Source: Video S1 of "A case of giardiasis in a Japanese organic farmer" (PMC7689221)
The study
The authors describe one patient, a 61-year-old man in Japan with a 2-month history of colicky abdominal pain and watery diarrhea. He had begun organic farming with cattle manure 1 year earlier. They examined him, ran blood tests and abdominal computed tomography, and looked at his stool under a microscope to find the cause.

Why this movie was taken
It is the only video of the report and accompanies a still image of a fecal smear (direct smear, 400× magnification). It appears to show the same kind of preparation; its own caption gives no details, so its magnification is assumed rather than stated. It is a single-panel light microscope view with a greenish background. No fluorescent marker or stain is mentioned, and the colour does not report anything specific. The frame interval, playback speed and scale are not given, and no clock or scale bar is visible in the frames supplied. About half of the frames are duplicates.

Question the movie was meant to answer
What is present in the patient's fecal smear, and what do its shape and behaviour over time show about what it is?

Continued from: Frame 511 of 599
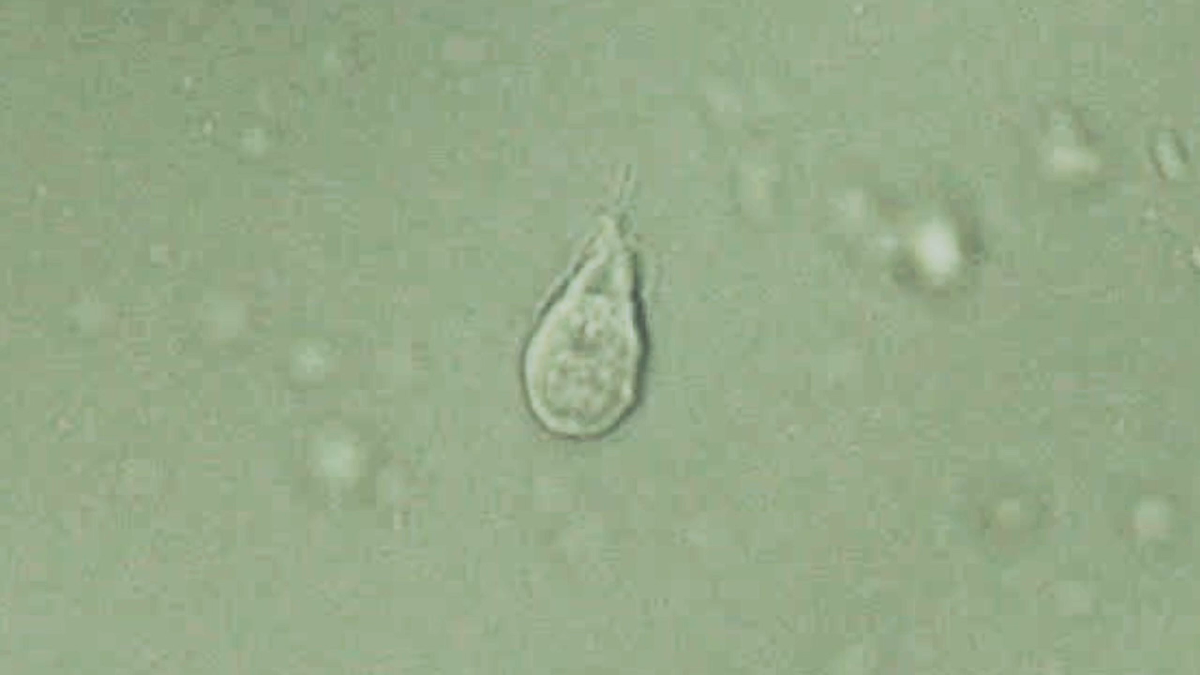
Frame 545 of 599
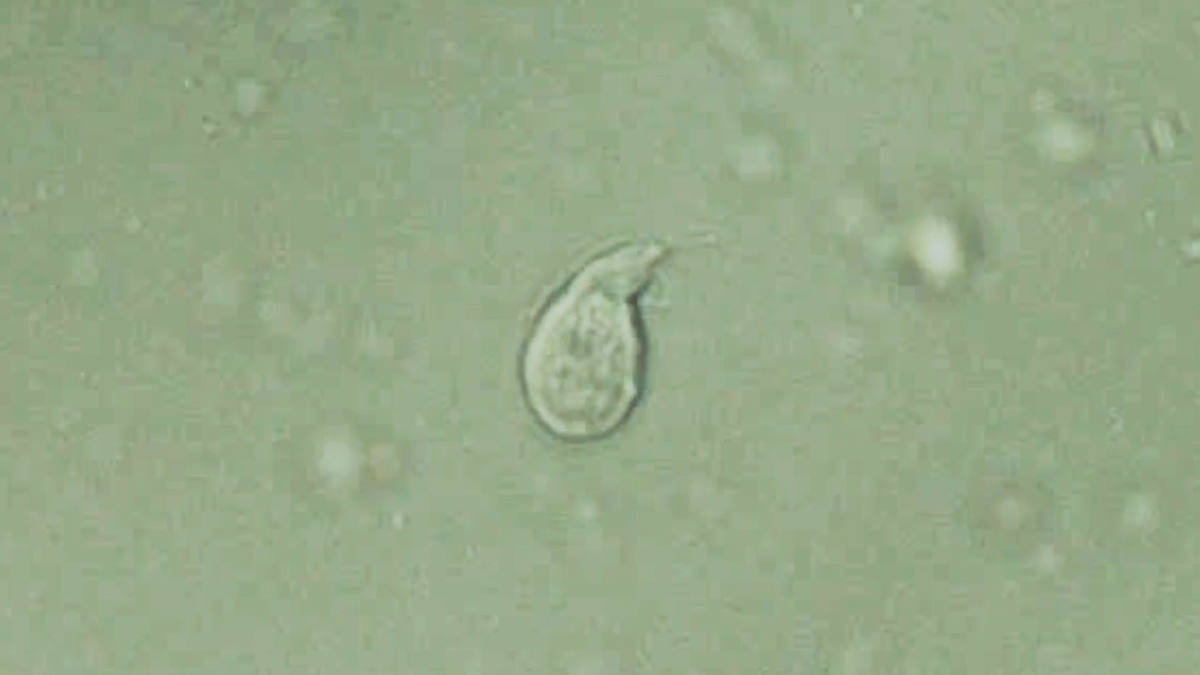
The cell bends its extended tail sideways into a hook again, so this side bend is a repeatable posture that alternates with the out-of-view fold. The tail starts nearly in line with the body, swings over in the first half of the interval, then slowly deepens into a hook with a sharp inner notch at its base. The front stays in place. The slow flow still carries particles toward the tail side, which should straighten a passive tail, so active bending is more likely. In a Giardia trophozoite, caudal microtubules or axonemes probably drive it.

The paired filaments at the tip turn with the tail and soon point further into the bend than the tail does. Passive threads should lag behind the stroke, so these are probably caudal flagella bending actively. Finer curled filaments also appear beside the notch, well away from the tip, which supports a second flagellar pair, perhaps ventral or posterolateral. The inner spot persists, but paired nuclei remain unresolved.

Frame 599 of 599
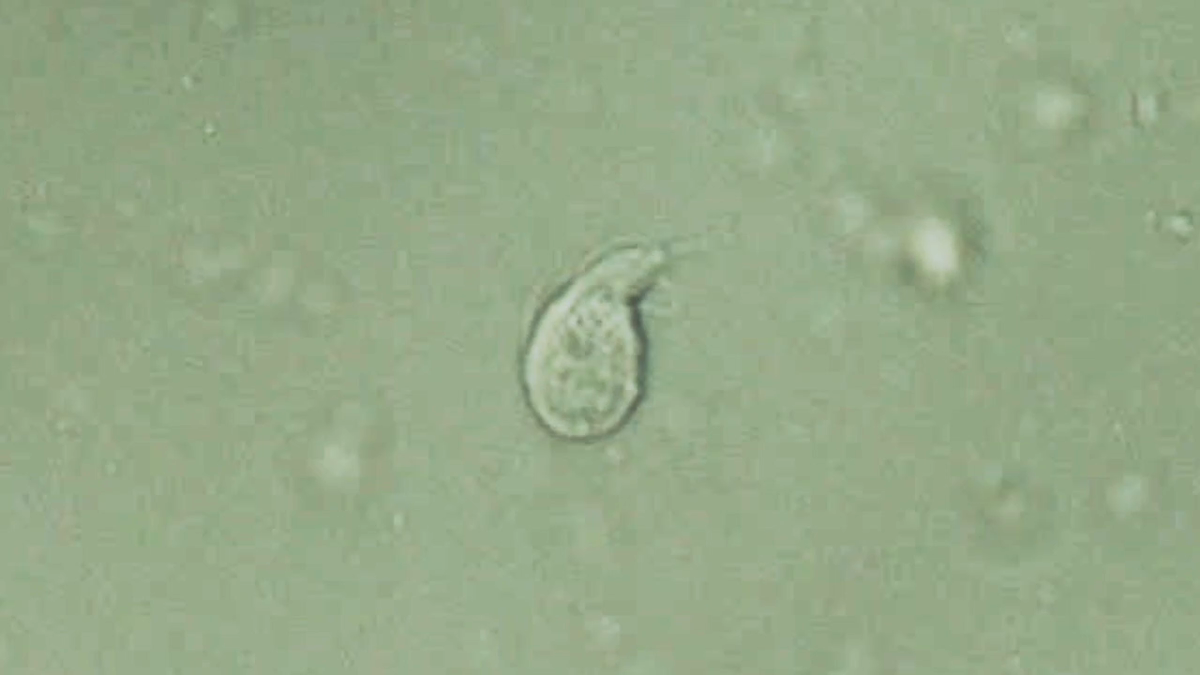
The cell keeps its tail hooked to the end of the movie, and the rhythmic beat at the base of the hook is running again, now about once every three to four frames at the outer shoulder and in the contents just in front of it. The beat therefore goes with the side hook, and its return shows the flagellar machinery still active while small particles drift past toward the tail side and the front stays put. The filaments past the tip change between a longer trailing strand and shorter, spread lines, and those beside the notch go from curled to straighter. More than one flagellar pair is probably moving, although no single filament's wave can be followed from base to tip.

Overall, a live, pear-shaped flagellate with a front that settled early, a repeatedly flexing tail, a beating tail base and filaments at its rear best fits a Giardia trophozoite. In other work, its ventral flagella beat while the disc is attached [PMC3150270]. Chilomastix and trichomonads, the main alternatives, carry most free flagella at the front, where none are seen here. In other work, rapid transit in watery diarrhea expels trophozoites before they encyst. Paired nuclei, a disc, eight flagella and size remain unestablished, and the movie cannot show whether manure was the source.

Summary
A single live flagellate, best read as a Giardia trophozoite, bends its narrow tail again and again while its broad front becomes fixed in place. Up to about frame 43 the front recoils by about a tenth of the body length with each tail fold; from about 45 it hardly moves, even during full folds, so the cell probably became anchored, by its ventral disc or by sticking. The tail folds out of the plane of view and reopens many times from frames 26 to 95, hooks sideways from about 97 to 350, partly opens near 353, and folds again by 360. It holds this fold to about 480, opens and refolds by 485, stays mostly extended with brief dips to 511, then hooks again and stays hooked to 599.

During the side hooks, the outer shoulder of the tail base and the contents beside it change rhythmically, about once every four frames (96–317) or slightly faster (545–599). The front and surroundings do not. This is probably flagella beating at the tail base. Small particles drift slowly toward the tail side from early in the movie, nearly stopping around 171–247, while larger debris stays stuck.

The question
The movie answers partly. The smear contains a live, pear-shaped flagellate, most likely a Giardia trophozoite. Reversible tail bending (frames 26–95, 350–365, 481–545) argues strongly against a fixed-walled cyst or dead cell. Filaments at the rear (95, 483–545, 599) and a rhythmic beat at the tail base favour a flagellate over a ciliate, and their position argues against Chilomastix or a trichomonad, whose free flagella are mostly at the front. The movie does not resolve paired nuclei, a ventral disc, eight flagella, the wave of any single flagellum or cell size, and it shows no swimming. Species-level identity and the manure source need other evidence, such as stained smears, antigen tests or PCR.

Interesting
1. The tail base beats during the side hook (96–317, 545–599), but no such rhythm is detectable in the held fold (366–474). The beat could be ventral or posterolateral flagella that pause, or are merely hidden, when the tail folds. I am fairly sure of the rhythm and unsure of its source. In other work, ventral flagella beat at about 9 Hz during attachment [PMC3150270]; the frame interval here is not given, so the rates cannot be compared directly. High-speed imaging with a known frame rate and labelled flagella would test it.

2. The front recoils with each fold until about 43 and then stays fixed, including against a slow flow. The cell may have seated its disc in this interval, but it could simply have stuck. I am fairly sure of the change and unsure of the cause. Imaging contact with the glass, with the disc labelled or disrupted, over non-stick and ordinary glass would test this.

3. The filaments at the tip turn further than the tail does (about 511–545), and others curl beside the tail and the notch. Flagella may bend independently of the tail, with caudal and ventral or posterolateral pairs both active. My confidence is moderate for active motion and low for which pairs. Tracing each flagellum to its origin at higher magnification would test it.

